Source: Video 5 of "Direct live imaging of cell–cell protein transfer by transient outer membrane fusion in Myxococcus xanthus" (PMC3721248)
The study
The authors use live microscopy of single Myxococcus xanthus cells, a gliding, rod-shaped bacterium, to ask whether and how outer membrane proteins and lipids pass between individual cells. They use fluorescent proteins targeted to different parts of the cell envelope, and a fluorescent lipid dye.

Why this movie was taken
It belongs to the lipid-dye experiments. Cells stained with DiO, a small hydrophobic dye that inserts into lipid membranes, were washed and filmed with unstained cells on an agar pad. DiO is not made by the cells, so a stained cell holds a finite amount. The strain is not stated for this movie. Left: phase contrast, showing all cells. Right: green fluorescence, showing DiO, in the same field. One picture every 30 s; 14 frames, so about 6.5 min if none were dropped. No scale bar or clock is visible in the first and last frames. A white arrowhead added by the authors is present in the last frame.

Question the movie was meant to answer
Where is the DiO signal over time, within and around the cells, as they move relative to one another?

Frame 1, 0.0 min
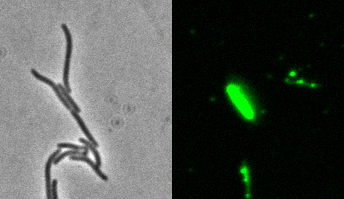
*Myxococcus xanthus* is a Gram-negative rod with an inner membrane, a thin peptidoglycan wall and an outer membrane. It glides over surfaces, reversing periodically, so neighbours repeatedly align, touch and separate. Other work shows that touching cells can exchange outer membrane proteins and lipids, which depends on the surface proteins TraA and TraB. Gliding cells also leave slime behind them. DiO probes the lipid side of this: it partitions poorly into water, so dye reaching an unstained cell would most simply come through membrane contact, fusion or picked-up membrane material.

At the start, one short cell within the upper chain carries nearly all the cell-associated dye. It already lies flank to flank with an unstained neighbour, and another cell touches it near its upper end, so the geometry for transfer exists. No other cell shows detectable DiO, including those in the lower cluster. The donor's signal is saturated, which hides the dye's distribution within its envelope and could mask faint dye in the adjoining flank.

DiO also forms beaded lines and scattered spots where phase contrast shows no cells. These are probably membrane fragments or vesicles left on slime trails, though dye aggregates could also make isolated spots. How long the contacts have lasted is unknown.

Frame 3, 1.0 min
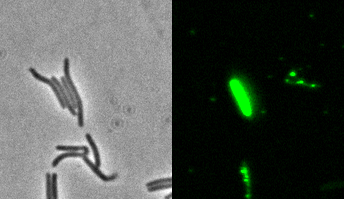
The unstained cells are sliding past the dye-loaded cell in opposite directions, turning limited contact into contact along both flanks. The upper neighbour glides down about half its length and now lies along the donor, with its leading pole beyond it. The next cell down the chain glides up into the bundle from the other side, leaving a gap to the lower cluster. The donor advances little and mainly pivots, probably pushed by its neighbours.

Despite this new contact, neither neighbour shows DiO along the parts extending clear of the donor's glare. Transfer may be slow or below detection; the saturated donor signal could hide a small loss.

A pair of cells gliding in at the lower right brings faint cell-associated DiO. They may have been lightly stained or may have acquired dye earlier; this movie cannot show which. The beaded deposits stay fixed while cells move, supporting material stuck to the agar.

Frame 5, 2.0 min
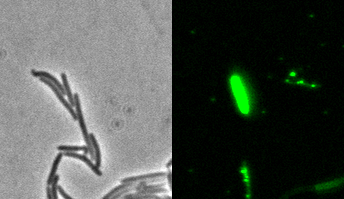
The unstained cells are now trading contact sites on the donor. The long neighbour on its outer flank keeps gliding down the chain, so that its trailing pole slips past the donor's upper pole to about mid-cell and its leading half reaches the lower cluster. On the opposite flank, cells slide along one another, one up and away and another down past the donor's lower pole. The donor makes little net progress, shifting slightly down and then back up. That could be a reversal or drag from its neighbours.

The departing neighbour's exposed front shows no DiO after at least two minutes beside the donor. Freely diffusing lipid should spread along a recipient, so any transfer so far is below detection, despite the donor's glare near the contact.

A raft arriving at the lower right contains a moderately stained cell behind a fainter one, both without the donor's saturation. Their difference could reflect uneven staining or earlier exchange; neither was seen acquiring dye.

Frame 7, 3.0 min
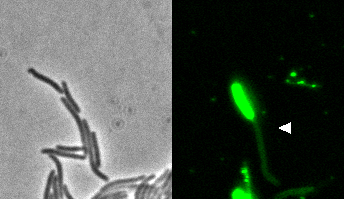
The donor has now passed DiO to the long unstained neighbour on its outer flank. At 2.5 min, as the neighbour's trailing pole neared the donor's lower pole, dye appeared along its body, strongest beside the donor and fading toward the leading pole. By 3.0 min the signal is dimmer near the donor and more even, reaching the bent front. A cell several micrometres long levelling within about 30 s fits lateral lipid diffusion, with supply falling as contact shrinks to the poles.

More than two minutes of touching without detectable dye, then sudden filling, favours a discrete opening, probably outer membrane fusion, over steady leakage. The signal follows a phase-dark cell as it glides, so it is neither fixed slime nor a thin tube. Still, this dye cannot show which membrane opened.

The donor remains saturated, so its loss cannot be measured. Unstained cells touching the recipient show no clear onward transfer. A second strongly stained cell enters from below.

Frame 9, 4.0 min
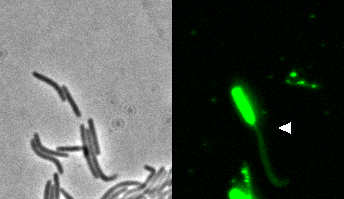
The recipient keeps its dye as the neighbours around it break contact with the donor, so what it received is a lasting part of its envelope. It glides slightly further from the donor, its leading pole slowing and curling, and the DiO follows that new bend, even along the cell and with no measurable dimming since 3.0 min. A narrow line of dye, about as bright as the recipient, also spans the short gap to the donor's lower pole, where phase contrast shows no cell. Glare around the donor's other pole is not enough to produce it, so a membrane strand drawn out as the cells part is likely, though dye residue on the agar cannot be excluded.

Touch alone again proves insufficient. An unstained cell slides off the donor's lower flank and lies along the recipient without visible filling, while another, beyond the recipient, glides back up the bundle, also dark. The donor itself shifts down slightly, and the upper cell follows to overlap its upper flank, still without detectable dye. The transfer therefore looks selective or sporadic.

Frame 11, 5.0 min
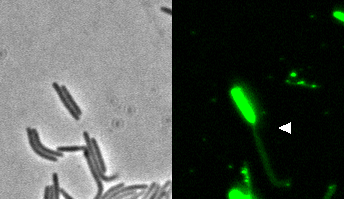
Contact is being renewed on the donor while the recipient keeps its dye. The upper cell glides down until nearly its whole length lies against the donor, which barely moves. At 4.5 min its still-projecting rear showed no DiO; now glare covers almost all of it, so transfer there can no longer be judged.

The recipient also hardly moves, and the unstained cells on both of its flanks slide down past it, exposing its upper pole. The DiO stays with the recipient. The passing cells show no filling, again arguing against leakage on touch, though a further share of so little dye could be undetectable. The recipient's brightness has held steady since 3.0 min, while the fixed deposits have faded by about a tenth. Its loss to neighbours is therefore small; dye still arriving from the donor could offset bleaching, unless DiO simply bleaches faster in the deposits. A spot at its curled pole appears only in this frame and could be a membrane fragment.

The narrow line of dye still crosses the cell-free gap to the donor, thinner than the recipient's body at 4.5 min and bending where it meets the recipient's pole now. A membrane strand fits this best; residue on the agar remains possible. Other stained cells arriving at the far edges have unknown histories.

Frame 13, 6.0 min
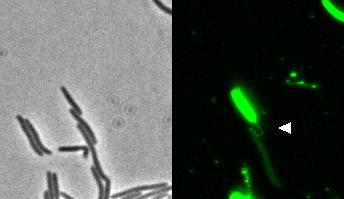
A membrane strand probably still joins donor and recipient, and a passing cell seems to displace it. The upper neighbour glides down off the donor, between it and the recipient, and onto the recipient's outer flank. At 5.5 min, as its leading pole meets the recipient's upper pole, the line between the stained cells changes from nearly straight to a small loop whose two sides follow the passing cell's edges. By 6.0 min that cell has slid on by about half a donor length, yet the loop has stayed beside the recipient's pole. Fixed residue would not have changed shape, and dye carried on the passing cell's front would have moved away with it. In other work, *M. xanthus* forms outer membrane tubes, and a tube drawn out as fused cells part, now draped round the passing cell, would fit. Glare still hides whether it is continuous with the donor.

The passing cell's body, now clear of the glare, shows no filling despite nearly full-length contact, so touch again proved insufficient. The recipient backs slightly toward the donor, probably reversing, and its curled pole straightens; the slack could help the strand loop. It keeps its DiO.

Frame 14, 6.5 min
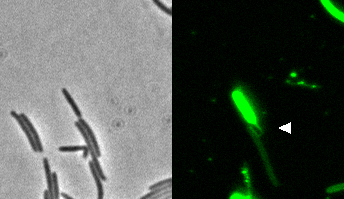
The passing cell finishes moving off the donor, while the loop between donor and recipient persists, strengthening the case for a membrane strand. That cell's trailing pole slides to just beneath the donor's lower pole, but the loop does not travel with it: it still closes around a dark centre beside the recipient's upper pole. Its donor-side arm is now thicker and clearly brighter, running from the donor's lower pole along the passing cell's outer edge before turning back to the recipient. More dye or bunched membrane in the strand could explain this, as could a little more glare, since the donor has edged closer. A tube draped over a cell sliding beneath it fits best. Dye on that cell's surface is less likely, because the rest of its body stays dark and the loop holds its place as the cell slides through. Donor glare still hides whether the strand is open to the donor.

Another unstained cell leaves the recipient's lower pole, and the DiO ends where that freed pole does, so the recipient keeps its dye without visible onward transfer. Over the movie, one neighbour filled abruptly while others touched without filling, which supports sporadic membrane fusion, though DiO alone cannot identify the machinery.

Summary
*Myxococcus xanthus* cells glide along one another, repeatedly making and breaking envelope contacts through which lipids might pass. At 0.0 min one short, saturated cell held nearly all the cell-associated DiO and touched unstained neighbours. Up to 2.0 min these slid along its flanks without detectable filling beyond its glare. At 2.5 min dye appeared along one long neighbour, strongest beside the donor. By 3.0 min it was more even and reached the leading pole, as expected if lipid entered locally and diffused through a continuous membrane. This sudden filling after prolonged contact favours a discrete opening, probably outer membrane fusion, over steady leakage.

From 3.0 to 6.5 min the recipient kept its dye at steady brightness while separating slightly, bending and straightening; fixed deposits faded by nearly a fifth. Other cells touched donor or recipient without visible filling. A narrow line of dye spanned the cell-free gap between the two stained cells. At 5.5 min it became a small loop as another cell passed, and the loop held its place to 6.5 min while that cell slid through, suggesting a flexible membrane strand.

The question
DiO stays mainly in the donor, but it appears in one previously dark neighbour at 2.5 min, spreads along it by 3.0 min, and remains there to 6.5 min. The 2.0, 2.5, 3.0 and 4.0 min frames show this best. A narrow signal also links donor and recipient after they separate. Outside cells, DiO marks fixed deposits that do not move with gliding cells.

The movie answers the question clearly for that transfer, and partly overall. Donor glare hides the contact site, saturation hides any small donor loss, other stained cells arrive with unknown histories, and faint transfer could be missed. One event cannot give a frequency, and DiO cannot identify the membrane or machinery involved.

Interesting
1. The strand between donor and recipient loops as a cell passes, then stays while that cell slides on. It is probably a membrane tube drawn out between parting cells; in a companion movie of DiO transfer, a longer strand spans two separated cells and later breaks up among passing cells. Confidence is moderate that it is a flexible strand, low that it is open, although the recipient's steady brightness would fit dye still arriving. Bleaching the recipient and watching for recovery through the strand would test continuity; electron microscopy could show its structure.

2. Filling began as the recipient's trailing pole neared the donor's lower pole. Fusion might be favoured near poles or by sliding, or the timing may be chance. Confidence is low. Many events, scored for contact position and duration with unsaturated donors and faster imaging, would test it.

3. Neighbours of the recipient stayed dark. Fusion may be selective, or the dye share too small to detect. In other work lipid dye passed only when both partners had TraA and TraB (PMC3325183). Confidence is moderate that visible transfer was rare, low on why. Mixing cells with and without TraA, using brighter outer membrane markers alongside an inner membrane marker, would separate these possibilities.

